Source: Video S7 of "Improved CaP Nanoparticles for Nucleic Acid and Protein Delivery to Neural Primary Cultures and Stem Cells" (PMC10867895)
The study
The authors develop "teleofection", a two-step way of making calcium phosphate nanoparticles that carry nucleic acids or proteins into cells, and test it in primary cortical neurons, neural stem cells and cell lines.

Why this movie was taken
It is one of a set (Videos S4-S9) of live recordings of spines and axonal structures in neurons transfected by teleofection; this one is captioned as an axon terminal. GFP (shown here as white on black, single panel) fills the transfected neuron and outlines its shape; it does not report activity. The plasmid is probably pLL3.7/Syn-Gfp, and the neurons are probably rat, at day in vitro 25 or 65; neither is stated for this movie. No gene knockdown or drug is mentioned. Methods: 63x oil confocal z-sections, shown as projections, one image every 2 min. Methods give 10 h recordings, but this file has 140 frames, so its exact duration is unsure. No clock or scale bar is mentioned; the original resolution was 0.066 µm per pixel, but any rescaling is unknown.

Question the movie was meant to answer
What do the shape and position of a GFP-outlined axon terminal do over time in a transfected neuron?

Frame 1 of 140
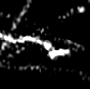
A transfected cortical neuron has filled one of its axons with soluble GFP, so we see where its cytoplasm is rather than whether it is firing. The axon shaft runs as a thick, uneven process, narrows, swells into an oval varicosity, and ends, just past a thin neck, in a broad terminal with a blunt tip and a pointed lobe at its base. In other work, such endings are supported by microtubules that deliver mitochondria, membrane and vesicle precursors along the shaft, while actin beneath the membrane pushes out or withdraws small protrusions. Bulges along an axon often hold mitochondria or presynaptic vesicle clusters, but GFP cannot tell us which is here, and the brightest parts are saturated, hiding internal detail. The fainter beaded strings nearby are probably thin axon branches, broken up because their narrow stretches hold too little GFP to detect.

The experiment asks whether a terminal at this stage stays put or keeps remodelling its shape and position over hours. At the start the ending is well filled and continuous with its shaft, apart from the constriction, with no widespread beading of the main axon to suggest degeneration. One frame cannot show whether it is growing, retracting or stable, nor whether it contacts a partner, since unlabelled neighbours are invisible.

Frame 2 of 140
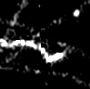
The axon ending appears to remodel its outline while staying joined to its shaft. Its neighbours, including the round bright body, moved by about the same amount in the same direction, so most of the displacement is drift of the field rather than growth or retraction. Against that shared shift, the oval varicosity has slimmed into a narrow link, and the neck beyond it is now filled, so the earlier constriction was not a fixed barrier. Cytoplasm has probably redistributed locally, perhaps as an organelle moved on, although a change in focus or tilt could look similar. The sharp step at the head of the link lies on a fixed seam in the recording, so it says nothing about the axon's shape.

The terminal's blunt tip now tapers into faint, thin extensions, and a short spike projects beneath its base. These could be actin-driven filopodia, which in other neurons form and retract within minutes, fast enough for the nominal 2 min interval. The dim fragments nearby also change, though, so the extensions need to persist before we call this exploratory growth.

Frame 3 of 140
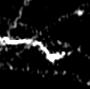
The terminal keeps its broad body and its place at the end of the axon, while its edges and the filling of its shaft keep fluctuating. The tapering extensions at the tip did not persist: the tip now ends in a rounded knob, with a separate faint fragment just beyond it. The tip may have pulled its thin processes back into a small swelling, or their necks may now hold too little GFP to detect, so this is not yet evidence of retraction or growth. The spike beneath the base is still there, shorter and broader, making it the better candidate for a real actin-supported protrusion.

The shaft, lumpy a frame ago, is now more even. Such quick smoothing argues against progressive degenerative beading and fits cytoplasm or cargo shifting locally. The link has also become a smooth bend, but its earlier step lay on the recording's fixed seam, which the drifting axon crosses at a new place, so that part is not remodelling. The faint neighbouring fragments also rearrange, so focus and noise probably contribute. A thin process now appears to reach the shaft, possibly a side branch or merely a crossing neurite.

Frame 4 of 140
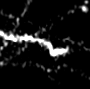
The axon ending holds its position and overall length while its edges keep flickering, which so far fits a terminal that is anchored and not advancing or withdrawing. Its base and tip moved together with the round bright body, so that displacement is again field drift. The link into the terminal now runs gently before bending down more steeply near the base, a local change that drift alone does not explain; the flexible axon may have shifted, though a focus change remains possible.

The tip's knob has become a short upturned prong, and the spike beneath the base is reduced to a faint, thin hook. Both could be actin-based protrusions being reshaped, but neither has kept one form long enough to show directed growth.

The pale gap before the link has filled while another appears farther back, and the shaft is lumpy again, so the smoothing in the last frame was temporary and weak evidence about axon health. The thin process near the shaft persists but looks broken, leaving its connection unresolved.

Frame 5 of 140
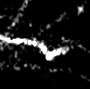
The axon ending looks stretched and more divided, its first change in length that shared drift does not easily explain. The base moved back along with the round body, but the tip barely moved, so the terminal now spans more distance. Its far end, solid with an upturned prong before, is thinner and split into a bead and a faint loop. The tip may have extended while cytoplasm stayed in the swellings, or it may be anchored to the dish or a partner while the axon behind it shifts.

The shaft before the bend has changed from nearly continuous to a row of swellings with dimmer necks, and a thin pale seam separates link from base. Tension or local cytoplasm movement could do this; if the beading persists, axon stress becomes a concern. However, the round body has turned star-shaped, so focus or image processing probably contributes, and it is a less reliable drift reference. The hook beneath the base is gone, consistent with a short-lived protrusion.

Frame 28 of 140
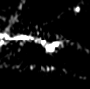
The axon ending has become more compact while staying joined to its shaft. Its tip drew back in roughly the first 20 min of the interval (nominal timing) and has hovered there since, with only a small part of the loss regained. Measured against the neighbouring neurites, its base also hangs slightly less low. The tip may have drawn cytoplasm back into the broad body, although thin outer processes holding too little GFP would also make it look shorter. The stretch in the last note was therefore not the start of sustained extension.

The row of shaft swellings has not progressed: most of the shaft is now continuous, with only a pale, uneven stretch before the link, which weakens the concern about axon stress.

Neighbouring processes look more like crossing neurites than branches. The arm below the shaft lines up with the steep neurite above it, and the thin process that reached the shaft earlier lines up with the strand carrying the round body. The faint path beyond the tip also runs on past the terminal, upstream on its far side, so it probably belongs to a passing neurite. On the faint neurite below the axon, bright packets appear twice, the later one still present; these are probably local swellings or cargo, showing that such packets are not confined to the bright axon.

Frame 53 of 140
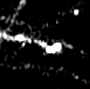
The axon ending has kept its compact, well-filled body over roughly 50 min at the nominal interval. Against the neighbouring neurites, it shows no lasting advance or retreat. The body shifts between rounded and elongated with a blunt arm, and around frames 47-49 it swelled for a few minutes into a broad mass reaching back into the link before shrinking again. Cytoplasm or cargo probably entered and left it, so its present squat form is not a new stage.

The shaft has changed more: it was thick and continuous until about frame 38, then thinned, and is now a swelling with narrow, dimmer necks. Beading has therefore returned. Cytoplasm may have moved out of this stretch, or tension may have thinned it; the faint neighbours did not dim with it, so bleaching is unlikely. The surviving link argues against breakage, but mild stress remains possible. The lower arm at the steep neurite has drifted to the edge of view, so its absence says nothing about branching.

On the faint neurite below, a bright packet moved a short way in the terminal's direction over frames 29-32, another lingered farther back until about frame 44, and one appeared near the far end at frames 50-51. These are probably travelling swellings or cargo, as may occur in the main shaft. Fragments beyond the tip keep to the path that passes the terminal, fitting a neighbouring neurite.

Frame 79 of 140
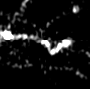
The axon ending has re-extended over roughly 50 min at the nominal interval, reversing the earlier compaction. Its squat body is now a bent arm: the link drops to a low base, and a narrower arm rises to a swollen tip. Against the neighbouring neurites, the tip has moved outward while the base has shifted much less. The outstretched form has lasted since about frame 65; its base-to-tip span is about half longer than at the start of the interval and its filled area about a quarter larger, so drift alone does not explain it. The round body exaggerates the advance, because it has itself slid along its own strand.

A large swelling filled the mid-shaft around frames 63-64, doubling its width, and dispersed within minutes just as the ending enlarged. Cytoplasm or a cargo cluster probably passed from shaft to ending, although it was not followed through the link. Actin- and microtubule-driven outgrowth, or the outer part being tugged outward, could also contribute. The arm now lies over the faint neurite that passes the terminal. It may be touching it, but a projection cannot show whether they meet.

Swelling shifts among tip, bend and link within minutes; at frame 75 the base nearly emptied while the tip stayed full. The shaft is beaded again, but its joins refill, arguing against progressive degeneration. A large swelling now sits near the steep neurite's junction.

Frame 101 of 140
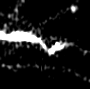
The axon has widened the shaft leading into the terminal. The narrow beads and dim necks of about 45 min ago (nominal interval) have become one thick, nearly continuous trunk, about twice its usual width since about frame 96, although the join to the link still briefly pales. The faint neighbours have not brightened to match, so a local gain of cytoplasm is likelier than a general signal change, though focus may contribute. The shaft near the steep neurite was swollen around frames 87-90, before the middle widened, so this material may have spread toward the terminal, but the bulge was not traceable in between. Actin-rich waves widen neurites in young neurons and are rarer in mature ones (PMC4805541); bulky cargo, or the shaft swelling reported after intense firing (PMC6131297), could do the same. Refilling further weakens the case for progressive degeneration or bleaching.

The terminal did not keep its extension. After about frame 82 its raised arm gave way to a large, low, rounded body, which then shrank as the shaft filled. The filled part was shortest about 8 min ago, and its arm has since partly lengthened again. The tip tapers toward the faint path beyond it, which belongs to the neurite passing the terminal rather than clearly to this axon. This favours a terminal close to a crossing neurite over a bouton on a continuing axon, without excluding either.

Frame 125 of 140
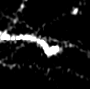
The axon ending has compacted again and the wide trunk behind it has slimmed, but at different times within these 48 min (nominal interval). The trunk stayed about twice its usual width until frame 105, then fell back to normal within about 4 min. The link thickened as it did so, by roughly half for several minutes, so trunk cytoplasm or a cargo cluster probably moved into it, although a side view of the whole volume would be needed to follow it. The faint neighbours did not dim to match, arguing against bleaching.

The tip changed later. Around frames 112-118 it briefly reached outward again, with a bright bead and then a hooked arm beside it, near the neurite that passes the terminal. By about frame 120 the arm had gone, and the squat form has held since, with the tip drawn back well inside its earlier reach and no net growth. The hook may have been a short-lived protrusion touching that neurite, or a swelling on the neurite itself.

The link is still thick and joined to the body without a pale neck, and a swelling sits again at the steep neurite's junction. The fine seams in the rear shaft are momentary, so they do not indicate breakage. Faint fragments form a string from the bend past the terminal and onward, as expected of a passing neurite.

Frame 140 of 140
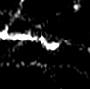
The axon ending finishes the movie compact and still in place, with its shape changing more than its position. Over the last half hour or so (nominal interval), the tip has hardly moved relative to the neighbouring neurites. The base hangs slightly less low, but only in the last few minutes, too briefly to call retraction.

The link was broad until minutes ago, then narrowed, which fits cytoplasm or cargo leaving it or a focus change. Its two latest weak points, at the terminal's neck and then as a pale gap at the shaft junction, both lie on or beside the recording's fixed seam, so they are poor evidence for a moving constriction or a break.

In recent minutes the tip has repeatedly tapered toward the faint path beyond. That path continues upstream past the terminal as a separate strand, so a protrusion or arm lying near a passing neurite explains it better than a bouton on a continuing axon, although a thin continuation running along the same path remains possible. Overall, the ending behaves as if anchored, repeatedly lengthening and compacting without lasting growth or clear degeneration.

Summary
Soluble GFP fills this axon, so the movie reports where its cytoplasm is, not whether it is firing. In other neurons, microtubules carry cargo along the shaft and actin shapes the membrane. Here a swollen ending stayed linked to its shaft while its filled outline changed repeatedly. Times assume 2 min per frame.

The ending began extended, drew back within about 20 min, and stayed compact until about 110 min. A swelling crossed part of the shaft near 125 min; from about 130 to 162 min the ending was enlarged and reached outward as a bent arm. The arm then collapsed into a low, rounded body. From about 190 to 208 min the shaft was twice its usual width; it slimmed within about 4 min while the link thickened. The tip reached out briefly again at 222-234 min, then stayed compact to the end at 278 min.

Cytoplasm or cargo probably moved among shaft, link and ending. Beading came and went without progressing, arguing against degeneration. Much of the quick movement is instrumental: the whole field wobbles about every 7 min, as it does in two companion movies, and a fixed seam in the recording creates false steps and gaps near the link.

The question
The movie answers the question partly. The ending stays in one neighbourhood and changes shape more than position: measured against several neighbouring neurites, its tip ranges more widely than its base. The round body is a weaker reference, because it slides along its own strand. The tip is out in frame 1, in by frames 10-12, out in frames 65-82, partly drawn back by frame 101, briefly out again near frame 112, and in from about frame 120. It ends more compact than it began, without lasting growth. The kymograph mostly shows the shared 7 min wobble, so it is not evidence of constant remodelling. Saturation, focus and the low signal in thin processes leave true retraction, and even whether this is a terminal, unresolved.

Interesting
1. The shaft doubled in width at frames 96-105, then slimmed abruptly, while the faint neighbours did not change to match. A shorter mid-shaft swelling at frames 63-64 dispersed as the ending enlarged, suggesting packets that pass along the axon; packets also appear on the neurite below. I am confident of the width changes, moderately of the link to the ending, and unsure of the cause. Actin-rich waves are best known from young neurons (PMC4805541), and axons can also swell after intense firing (PMC6131297). Unsaturated imaging of a membrane marker with LifeAct, mitochondrial and calcium markers, with and without an actin inhibitor, would separate these.

2. The arm repeatedly comes to lie over a faint neurite that passes the ending (frames 65-82 and 112-118). Averaging drift-corrected frames shows this strand continuing upstream past the ending, so the path beyond the tip is probably not this axon's own continuation. My confidence in a passing neurite is moderate to high, but contact is unproven. Labelling the two neurites in different colours, with synaptophysin and postsynaptic markers in full z-stacks, would test contact.

3. Shaft beading forms and refills rather than progressing. It could reflect reversible tension, mild stress or cargo traffic, but focus may contribute; my confidence is low. Faster full z-stacks with membrane, microtubule and calcium markers, compared with untransfected, dye-labelled axons, would test it.

